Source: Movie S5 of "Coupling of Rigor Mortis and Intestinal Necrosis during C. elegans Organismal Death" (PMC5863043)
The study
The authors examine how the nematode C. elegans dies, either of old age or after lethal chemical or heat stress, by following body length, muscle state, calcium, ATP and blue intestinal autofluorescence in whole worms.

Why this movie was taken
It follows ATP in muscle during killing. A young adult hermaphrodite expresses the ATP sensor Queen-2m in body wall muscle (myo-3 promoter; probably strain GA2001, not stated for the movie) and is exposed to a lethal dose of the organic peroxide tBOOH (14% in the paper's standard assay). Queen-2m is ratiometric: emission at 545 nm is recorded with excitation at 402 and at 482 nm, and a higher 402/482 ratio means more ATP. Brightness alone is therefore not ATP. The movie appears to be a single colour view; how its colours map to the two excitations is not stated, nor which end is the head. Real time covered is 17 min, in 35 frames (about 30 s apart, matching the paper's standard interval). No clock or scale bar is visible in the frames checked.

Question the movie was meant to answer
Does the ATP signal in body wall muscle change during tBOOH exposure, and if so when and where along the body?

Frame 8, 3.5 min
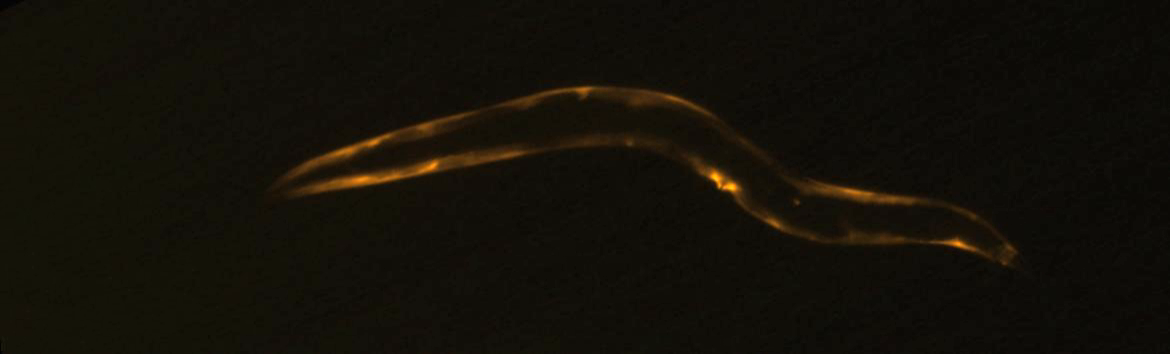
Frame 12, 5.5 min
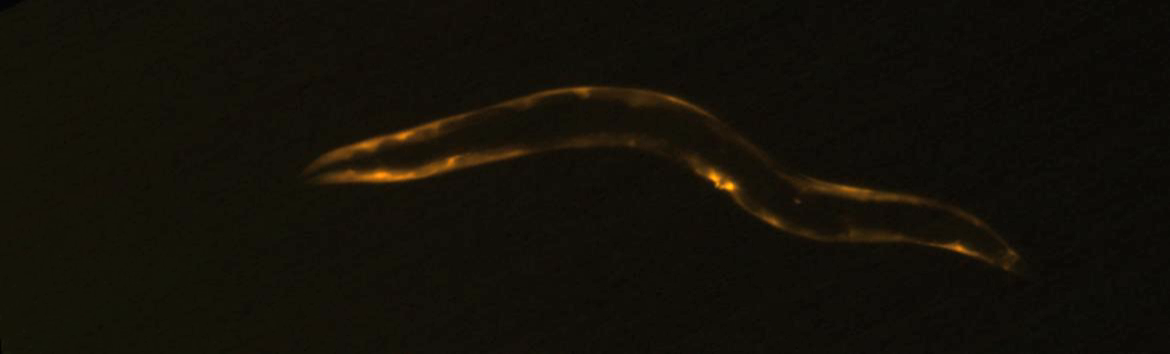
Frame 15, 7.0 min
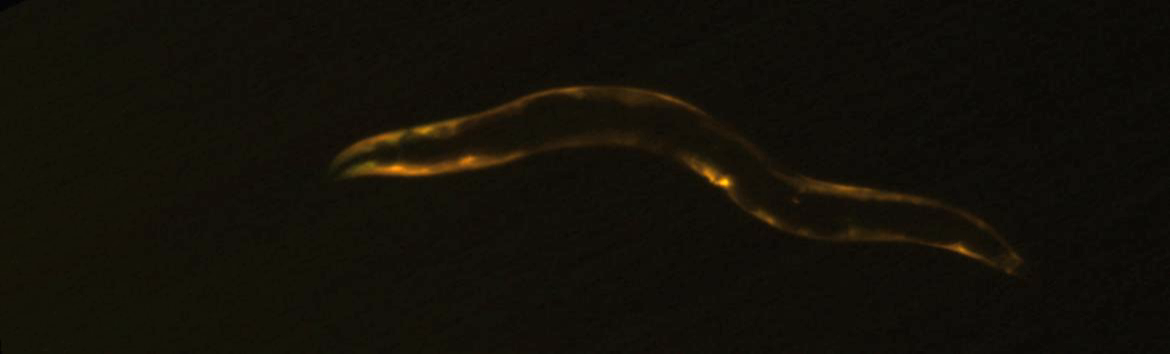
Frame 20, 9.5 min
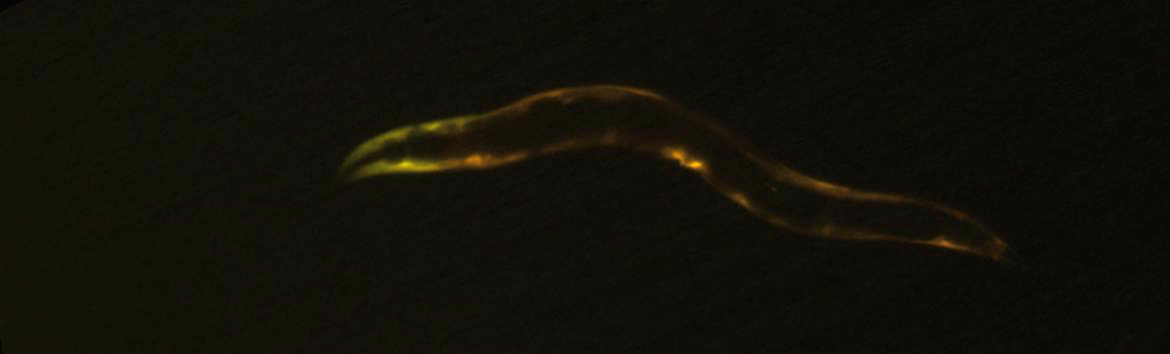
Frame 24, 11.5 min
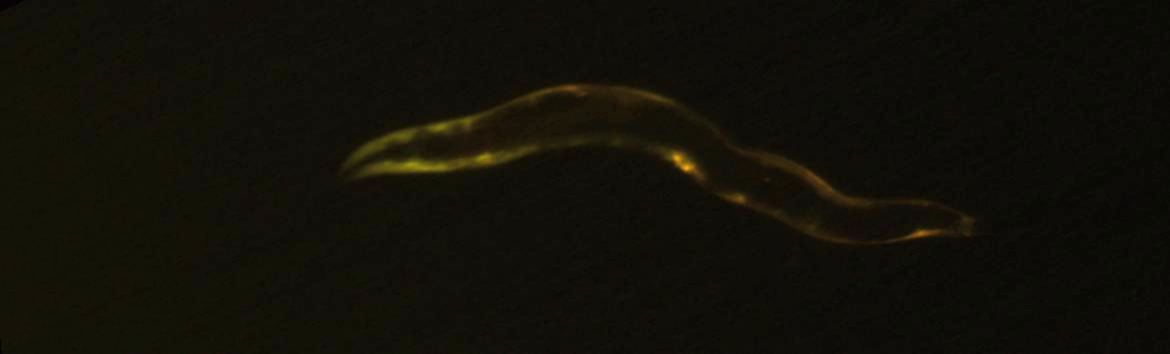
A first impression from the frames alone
Head muscle shifts its Queen-2m balance in out-of-order patches, probably cell by cell. Seen: at 7.5 to 8.0 min a patch farther back on the flank opposite the presumed vulva has clearly shifted, while a stretch of the same band nearer the mouth keeps its earlier balance until about 8.5 min. On the vulval flank, a shifted strip lies alongside an unshifted bright spot at the same body level at 8.0 to 8.5 min. Known: these bands are rows of mononucleate cells, some joined by gap junctions. Inference: each cell probably crosses a threshold of energy failure at its own time, so a smooth wave of ATP loss is too simple. Left and right quadrants overlapping in projection could make part of the side-by-side pattern.

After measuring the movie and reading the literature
Head muscle loses ATP signal patch by patch
In one poisoned worm, the ATP sensor in head muscle changes colour in patches, and on one of the two sides a patch farther back changes about 45 seconds before most of the stretch in front of it.

The tests that would prove failure cell by cell cannot be run here: there is no cell-border marker, no second Queen-2m worm, no pH control and no gap junction mutant. What follows is one worm, and one inversion among five patch boundaries.

A worm dying in peroxide is said to lose muscle ATP in a wave that runs mainly from head to tail. The video abstract gives orange as high ATP and green as low, though the movie's colours are uncalibrated. I followed the head muscle on both flanks with the moving tissue. On the upper flank, a patch behind a dark gap switches almost in unison near 7.0 min, mostly within about a minute. Most of the stretch in front of it, nearer the mouth, switches at 7.6-8.1 min. At frames 16-17 they differ by 0.3 in ratio, against noise of about 0.04, and both start and end at the same levels. No strictly head-to-tail curve fits this flank as well as flat steps do. The reader's side-by-side strip is also there: at frame 16 the inner part of the lower band leads the outer part.

Simple artefacts fail: colours are aligned within 0.25 pixel, the upper flank is unsaturated, and red falls while green rises. Figure 5C, probably the same worm, shows the same inversion at 10 min: 0.86 in front, 0.65 behind. That argues against video coding; it is not a repeat.

Other measurements cut against the strong reading. The lower flank runs in order, and a continuous ordered curve fits it better than steps. The inner edge of the upper front stretch starts as early as the rear patch, as overlapping muscle rows would predict. In Figure 5C the patches fall together before they diverge (all). So a shared decline with local differences in timing is better supported than purely abrupt single-cell collapse. Patch length suggests one cell, but each flank overlays two quadrants of two rows. Gut cells acidify at this kind of death, so the sensor might partly report damage.

The paper plots regional averages (Figures 5B and S5B) and does not, in the passages read, mention the inversion its own image contains. The nearest known results are that paper and the cell-to-cell wave of intestinal death. What is left as new is a local exception to the head-to-tail order in one worm's head. Several worms with marked muscle cells and confocal ratio imaging would decide it.

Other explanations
1. Smooth head-to-tail wave whose overlapping muscle rows or left/right quadrants are offset in time (about 25%). For: inner and outer bands differ on both flanks; the ordered lower flank. Against: the rear patch leads both halves of the front stretch at frame 16 (rear 1.19-1.41, mostly about 1.2, v front 1.34-1.64 outer and 1.33-1.52 inner), and the patch is nearly in unison. Two offset rows could still do this if different rows dominate front and rear.

2. Uneven entry of peroxide sets the order (about 10% as main cause; compatible with cell-wise switching). For: nothing measured. Against: sharp patch edge on the upper flank. Untested.

3. The sensor follows pH or damage rather than ATP (about 15%, overlapping the others). For: intestinal pH falls from about 7.35 to 6.6 at t-BOOH death. Against: inhibitor and starvation validation in Figure 5A; no muscle pH control found. It would change the meaning, not the pattern.

4. Display, saturation, excitation lag or video coding (about 5%). Against: controls in checks and the separate rendering in Figure 5C.

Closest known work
Nearest: PMC5863043 (source, opened): the same experiment, a regional head-to-tail ATP wave. Left as new: patches within the head and one inversion of order.
PMC3720247 (opened at passages): necrosis and calcium pass front to back along intestinal cells, needing INX-16; a second mid-body focus sometimes appears. Differs: intestine, calcium and blue fluorescence, not muscle ATP.
PMC11051652 (opened at passages): Queen-2m muscle strain GA2001 under anaesthetics and rotenone; relative ATP between treatments, no patch timing in the passages read.
PMC3793928 (opened at passages): body wall muscle coupling and two rows per quadrant; anatomy only.
PMC5356515 (not opened, abstract only): pharynx calcium rises attributed to energy depletion.
Cell-by-cell rigor in isolated heart cells is a recalled lead; a check found no such paper.

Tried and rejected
Saturation, gamma, misregistration and repeated frames do not explain the pattern. The step model is not favoured on the lower flank (ordered rms 0.07 v steps 0.16-0.22), so "staircase on both flanks" was dropped. The inner edge of the upper front stretch leads its outer half at frame 14, so "the whole front stretch lags" was narrowed to most of it. Poor fits at dim upper positions (x 477-495) were not used. A first crop of the Figure 5C panels failed and was redone. The GCaMP3 movie gave no conclusion: repeated groups of frames, uneven resting expression. Searches found no direct match.

